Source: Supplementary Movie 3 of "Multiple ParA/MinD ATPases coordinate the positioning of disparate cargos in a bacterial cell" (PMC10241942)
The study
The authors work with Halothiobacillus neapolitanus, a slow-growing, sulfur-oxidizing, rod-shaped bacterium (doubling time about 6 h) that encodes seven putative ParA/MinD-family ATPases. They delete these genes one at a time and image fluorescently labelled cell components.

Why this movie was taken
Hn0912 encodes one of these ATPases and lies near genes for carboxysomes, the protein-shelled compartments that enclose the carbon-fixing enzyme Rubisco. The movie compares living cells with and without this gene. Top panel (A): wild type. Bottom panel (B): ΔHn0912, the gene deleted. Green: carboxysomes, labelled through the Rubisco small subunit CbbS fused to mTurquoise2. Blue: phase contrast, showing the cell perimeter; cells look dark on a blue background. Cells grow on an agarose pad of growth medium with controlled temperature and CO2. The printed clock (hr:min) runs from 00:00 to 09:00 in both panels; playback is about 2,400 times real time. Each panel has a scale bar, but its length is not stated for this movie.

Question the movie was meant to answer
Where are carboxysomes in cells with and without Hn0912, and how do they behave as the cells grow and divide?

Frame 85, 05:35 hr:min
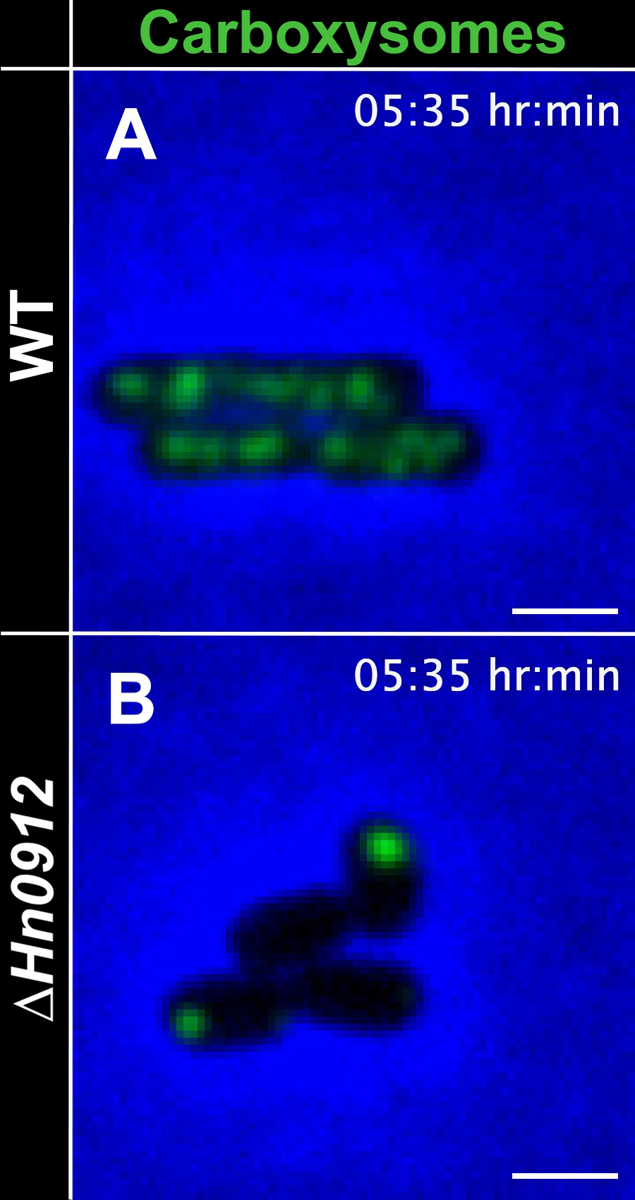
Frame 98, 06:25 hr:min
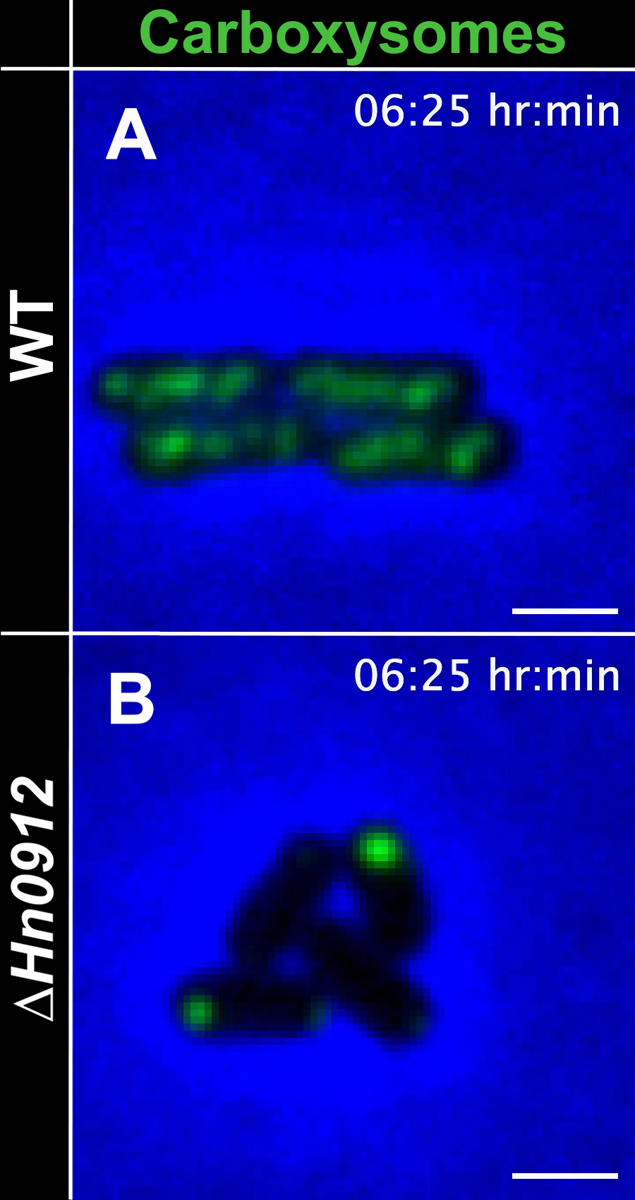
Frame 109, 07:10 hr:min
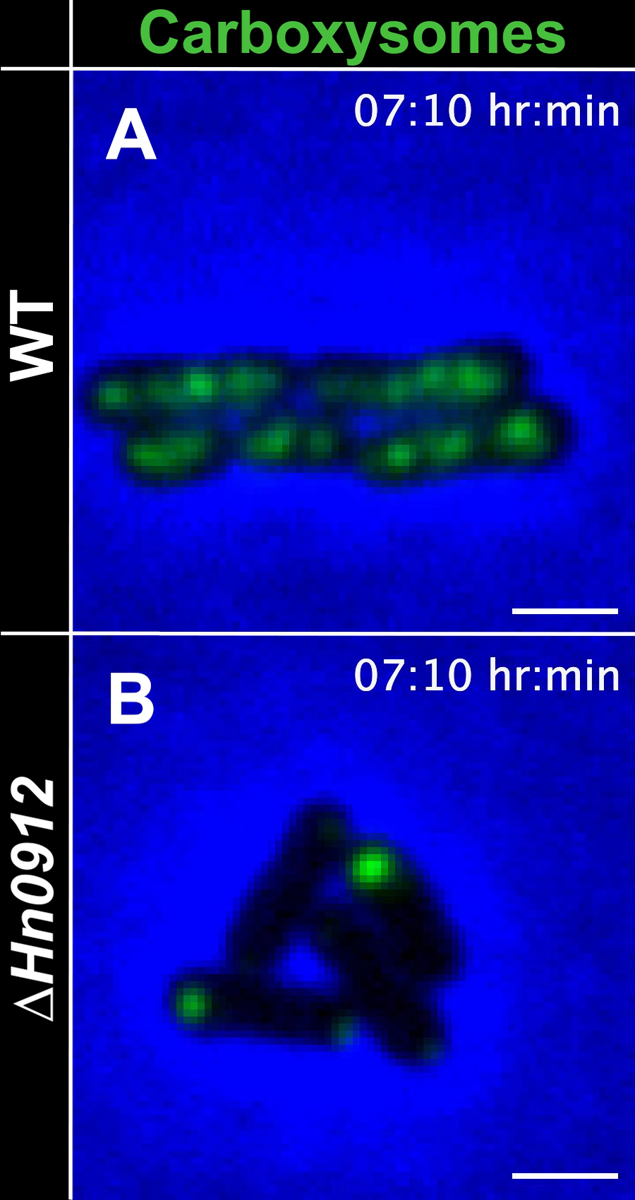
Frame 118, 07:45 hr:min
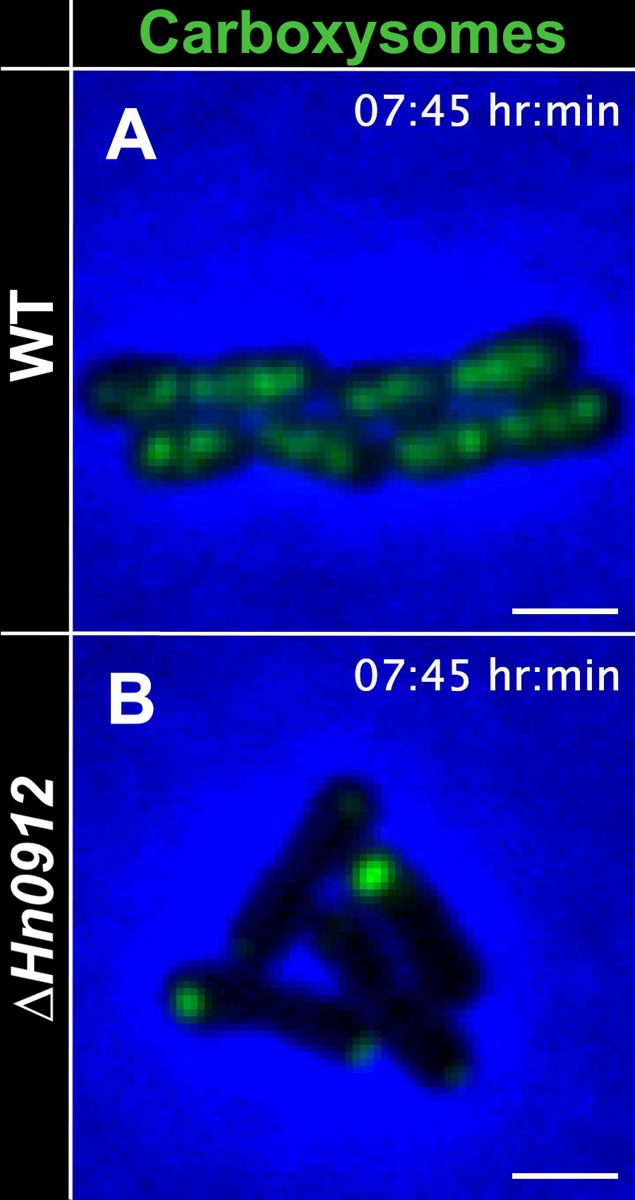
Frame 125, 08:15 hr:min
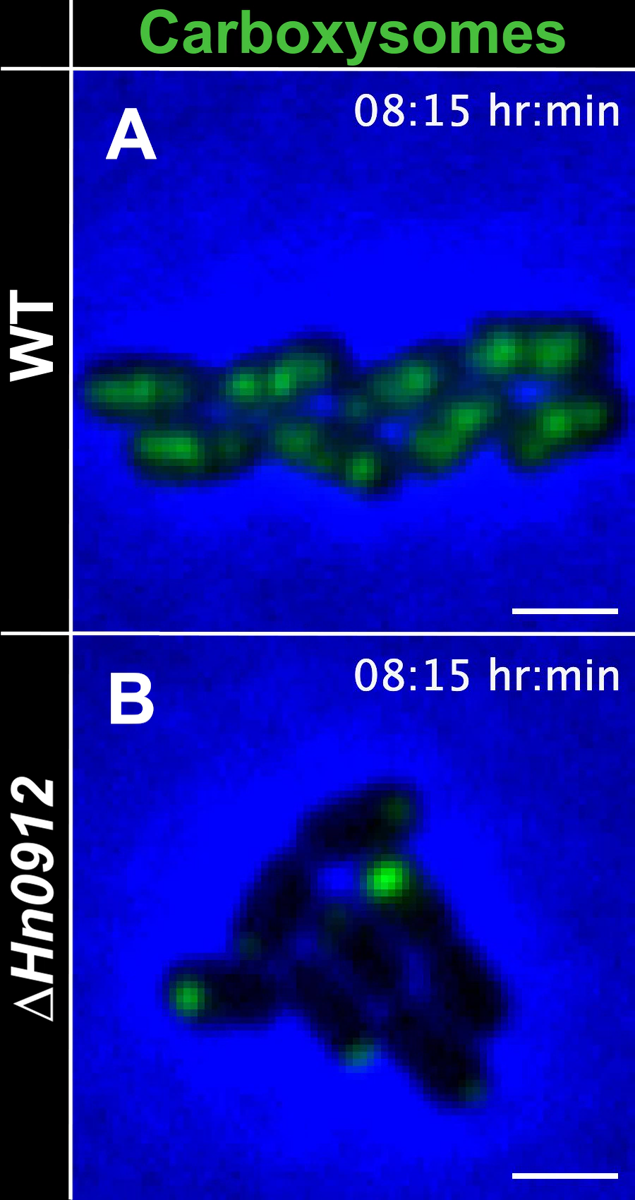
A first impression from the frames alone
The dimmer main cluster appears to stop growing once a second focus arises in the same cell; the brightest cluster gains no partner. Seen by eye: the dimmer main focus brightens clearly up to about 04:35, then changes little, while a small focus at the same cell's new pole appears at about 05:15–05:35 and strengthens. The cell with the brightest focus shows no second focus at its other pole until its next division, and its focus looks brighter after 05:35 than before. Inference: the poles may compete for newly made Rubisco or new carboxysomes. A large cluster may be a sink that suppresses a second site, while a smaller one lets cargo escape to the other pole. Change in tilt or focal depth is an alternative.

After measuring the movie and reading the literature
Carboxysome cluster slows as second pole fills
In one bacterial cell that cannot spread out its carbon-fixing compartments, the polar cluster slowed to about a third of its earlier growth around the time the cell divided and a second cluster began, but another cell in the same movie did not slow, so competition between the poles is untested.

Without McdA, carboxysomes clump at the cell poles. The first reader noticed that the dimmer of two old clumps seemed to stop growing when a second clump arose in its cell, while the brightest clump gained no partner.

The needed tests come first. Many ΔmcdA cells, labelled new protein and z-integrated data are not available. The one repeat possible in this movie came out against the claim: in a sister cell, focus R grew at the same rate before and after a second focus appeared at its other pole (6.1 and 6.5k per hour). Slowing with a new partner is thus 1 of 2 timed cells.

What is seen: the dimmer cluster, P2, fell from about 18k to 6k units per hour, with a fitted change at 5.07 h (4.57-5.57). It slowed and did not stop. A second focus, Q2, began beside the new division site at about 5:10-5:15 and grew at 17k per hour. The slowing holds across disc sizes and relative to P1, and P2 is not saturated. P1's far pole stayed near background until at least 8:10, where Q2 was 8 to 60 times stronger.

What speaks against competition: P2 was already slowing an hour before Q2 (30k to 16k per hour), and P1, without a partner, slowed over the same hours and again after about 6.65 h. Division halved the cell at the same moment. Both main foci flicker together, a sign of shared focus or lighting changes. Much of the rise in green lies outside my discs. The combined P2+Q2 curve has no break from 2.9 to 9 h, which favours shared supply, but it rises relative to the hour before Q2.

The stronger idea, that a large cluster suppresses a second site, has one case for it (P1's cell, one of four) and one against: in the first cell P2 grew opposite P1 while P1 gained almost nothing. About half of mutant cells have a single focus anyway.

The paper reports clusters at one or both poles and calls them stagnant, without growth curves; Fig. 2, Fig. 3c and Supplementary Fig. 4 were viewed. In E. coli, capture of new protein by an existing polar aggregate, or its escape to the other pole, is already published. I give shared supply 40%, division or supply change 35%, and imaging 20%. It is a modest new instance of known behaviour, with its mechanism untested.

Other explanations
1. Division or a change in supply not involving Q2 (about 35%). For: division coincides; P2 slowed from 3.9 h and P1 slowed with no partner; R did not respond to V. Against: P2+Q2 does not fall although the cell area halves.

2. Focus, tilt or illumination as main cause (about 20%). For: P1 and P2 flicker together (r 0.68-0.82) and both rise fast near 2.9-3.9 h then slow; cells swing on the pad; single-plane display movie. Against: the change remains in P2/P1 and across discs; P2's compactness is steady after 5 h; Q2 rises for 4 h.

3. Clipping (under 5% for P2): P2 peaks near 177 of 255. It does touch late P1.

4. Movement of material from P2 to Q2 (under 5%): P2 never declines overall; no travelling spot in frames viewed.

5. A large cluster suppressing a second site (about 10%; not exclusive of the others): 1 cell for, 1 against.

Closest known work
Nearest: PMC4123723 (opened). Aggregating GFP fusions in E. coli: with slow addition the existing polar aggregate captures new protein; with fast addition another forms at the other pole. Same: capture or escape. Differs: overexpressed fusions, population classes. Left as new: only growth curves of paired carboxysome foci, with slowing in 1 of 2 cells.

PMC12204374 (opened): H. neapolitanus without McdB has nucleoid-excluded carboxysome aggregates at one or both poles; no growth curves in passages read.

PMC3636022 (opened): E. coli aggregates placed by diffusion and nucleoid crowding; misfolded protein, mostly one focus.

PMC3762834 (opened): Synechococcus carboxysomes are born one at a time at existing ones, timing not tied to division; positioning system intact.

PMC8406218 (opened): Synechococcus mcdA/mcdB mutants have fewer, brighter aggregates; static counts in passages read.

PMC8262871 (opened): review; aggregates near poles without McdA or McdB.

PMC5916526 (not opened; abstract): theory of competing polarity clusters, an analogy only.

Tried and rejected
Repeat of slowing in a second pair, R then V: not found. Third pair, U and W, uninformative: W starts about 5.92 h and U about 6.25 h, both too faint at onset to time a slowdown. P2's speed-up as release from P1 at first division: not supported, because it starts at 2.33 h (2.17-2.67), before the cells separate, and P1 rises too. Clipping: rejected for P2. Disc size: rejected. Frame-to-frame anticorrelation of P2 and Q2: absent; they flicker together (r 0.39-0.58). First search for a partner in P1's cell picked up only P1's halo, redone in a check. Area tracking by watershed gave plausible cells at frames 76 and 85 only. Closed fluorescence budget: abandoned.

